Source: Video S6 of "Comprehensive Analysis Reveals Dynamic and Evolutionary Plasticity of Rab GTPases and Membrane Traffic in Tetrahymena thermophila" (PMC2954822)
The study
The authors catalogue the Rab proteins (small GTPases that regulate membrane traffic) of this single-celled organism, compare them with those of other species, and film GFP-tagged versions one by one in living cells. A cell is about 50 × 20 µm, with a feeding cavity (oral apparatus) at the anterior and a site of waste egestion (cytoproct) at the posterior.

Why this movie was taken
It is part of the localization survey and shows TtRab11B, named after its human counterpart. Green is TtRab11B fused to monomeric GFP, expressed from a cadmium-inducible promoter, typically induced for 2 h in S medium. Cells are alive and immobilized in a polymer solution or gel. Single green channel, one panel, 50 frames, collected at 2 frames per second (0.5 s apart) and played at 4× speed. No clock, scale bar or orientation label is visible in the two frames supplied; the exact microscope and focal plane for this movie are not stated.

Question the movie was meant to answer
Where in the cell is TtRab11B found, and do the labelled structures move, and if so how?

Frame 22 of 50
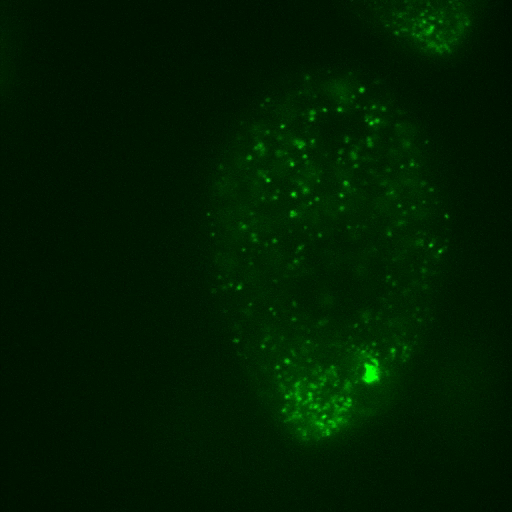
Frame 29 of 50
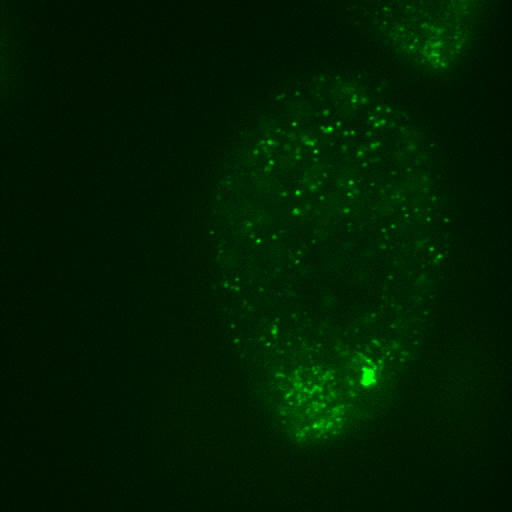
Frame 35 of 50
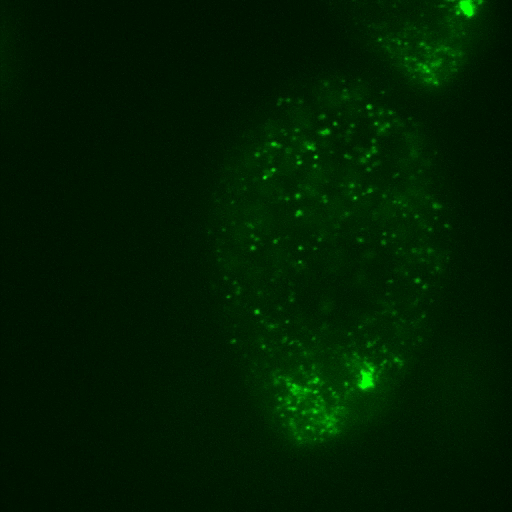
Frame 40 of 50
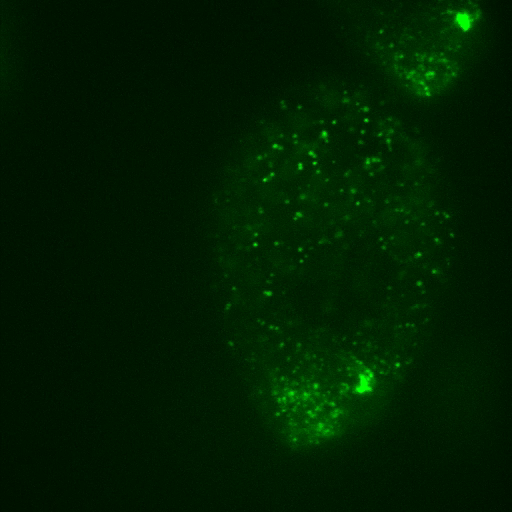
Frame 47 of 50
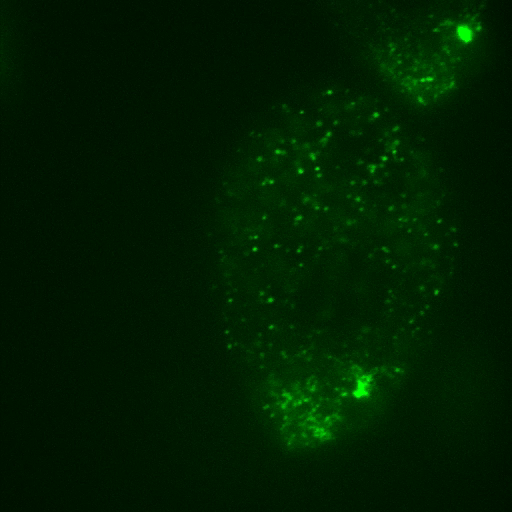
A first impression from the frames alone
A bright TtRab11B compartment makes a long posterior-directed run, turns inward and parks. Seen: an initially irregular or double bright punctum is clear from about frame 26 and probably traceable from frame 22. It moves toward the posterior until about frame 41, swings inward at about frames 38-41, then mainly drifts with the cell to frame 50. From frames 26 to 41 it gains roughly 7-8 µm on the hub in 7.5 s, about 1 µm/s if the cell is 50 µm long. The cell itself drifts the other way, and a dimmer punctum nearer the edge of the same flank stays almost fixed over frames 33-43, so drift or turning does not explain the run. The earlier notes missed it; the summary allowed directed travel for only two puncta, both near the hub. Inference: a larger or clustered carrier follows a longitudinal track, possibly microtubules, and is then captured. This would show that long-range transport is not confined to the hub fringe.

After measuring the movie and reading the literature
A bright membrane carrier travels away from mouth
In one living Tetrahymena cell, one bright body labelled by TtRab11B left the crowded front of the cell, travelled about 13 µm away from it in 11 seconds on the side opposite the mouth, turned inward and stopped, whereas the authors describe movement mainly toward the mouth.

What cannot be tested comes first. There is one TtRab11B movie, and the long run was seen for one body in one cell. No microtubule label or inhibitor is present. Frequency, track and motor are therefore open.

Tetrahymena feeds through a mouth near its front. The source paper reports TtRab11B vesicles moving along a fibre toward the mouth, predominantly. The first reader noticed a bright body going rearward on the opposite flank.

That body is real. It was linked in every frame from 19 to 50 with one candidate per step, and its brightness varied by 8.5%. Relative to the cell it covered 13.4 µm in 11 s, in three nearly straight legs, turned inward at frames 37-39, and then stayed within about 1 µm. The first five frames of this run are the least secure; frames 26-41 alone give 7.8 µm at 1 µm/s, as the reader wrote. Distances assume a 50 µm cell.

Cell movement does not explain it. With the body itself excluded, none of 7-16 neighbours per window moved even half as far along its direction over frames 19-41. Chance linking in shuffled frames produced bright runs of at most 60 px, against 88 px.

Several results limit the claim. Shuffled frames gave as many runs as real ones, so the body stands out only by its length and brightness, and I cannot say how much traffic goes either way. A second outward mover that I first reported as 5 µm shrank to about 2 µm on re-tracking. A search for a labelled thread along the path was negative; its positive control was disturbed by the bright hub. The body is among the brighter puncta, not the brightest throughout, so a 'larger carrier' is weak. 'Capture' is only a 4.5 s stop.

Speed, straightness and turning favour motor transport on the cytoskeleton. Microtubules are likely because the paper attributes similar movements of other Rabs to them, but actin is not excluded.

The paper contains the movie and mentions a predominant direction, yet I found no description of an outward run, its speed or its stop. Figure S5 shows very little overlap of TtRab11B with an endocytic dye, so the cargo is unknown. Movement of Rab11 membranes both ways is established in animal cells. This is a modest exception to a one-way delivery picture. Many cells filmed in three dimensions with labelled microtubules would decide whether it is a pathway.

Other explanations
1) Mis-linked puncta: against, single candidates, steady brightness, bright false runs at most 60 px; for, dim links are unreliable and 19-24 is crowded. About 0.03 for 24-41, 0.08 for 19-24.
2) Drift, turning or rolling: neighbours do not share the motion. About 0.03. Depth was not measured, so neighbours are matched in the image plane only.
3) Streaming: would carry neighbours; none of 7-16 per window followed. A very narrow stream remains possible. About 0.04.
4) Actin-based transport: not distinguishable from microtubules here. About 0.2.
5) Carried on a moving unlabelled phagosome or tubule: contacts at 27-34 allow it; no bright-field. About 0.08.

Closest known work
Nearest, opened: PMC2954822 (source). Same movie and protein, directed vesicle movement; it reports mouthward movement along the oral fibre. In other Rabs (D3, 6B, D6, D7) it describes long-range or microtubule-like movement. Left as new: one measured outward TtRab11B run on the opposite flank, with turn and stop.
Opened: PMC4071412 (review). Recycling endosomes move both ways; Rab11 switches between kinesin-1 and dynactin. Same behaviour, animal cells.
Not opened, search entries only: PMC10662051 and PMC12937800 (runs, pauses and reversals; not ciliates). Ten searches found no outward TtRab11B run in a ciliate; only open titles and abstracts were searched.

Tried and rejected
Directional census: 30 real candidate runs against 31-61 in shuffled frames. Of 7 bright runs, 6 ended farther from the hub, but all except the target fall below the 60-px chance limit, so no outward bias is claimed.
Second outward mover: my first report said about 5 µm over frames 1-9. Withdrawn: re-tracking shows a bright spot staying 26 px from the hub in frames 1-3 and moving to 42 px by frame 6 (about 2 µm), then contrast falls from 86 to 16 and the link is lost.
Labelled-thread test: negative, with an imperfect positive control. First neighbour control included the target in one window; replaced by a check. First tracker lost the punctum at frame 40; replaced by a check. S5 kymograph gave only slow or stationary spots; S7 movement was not timed.

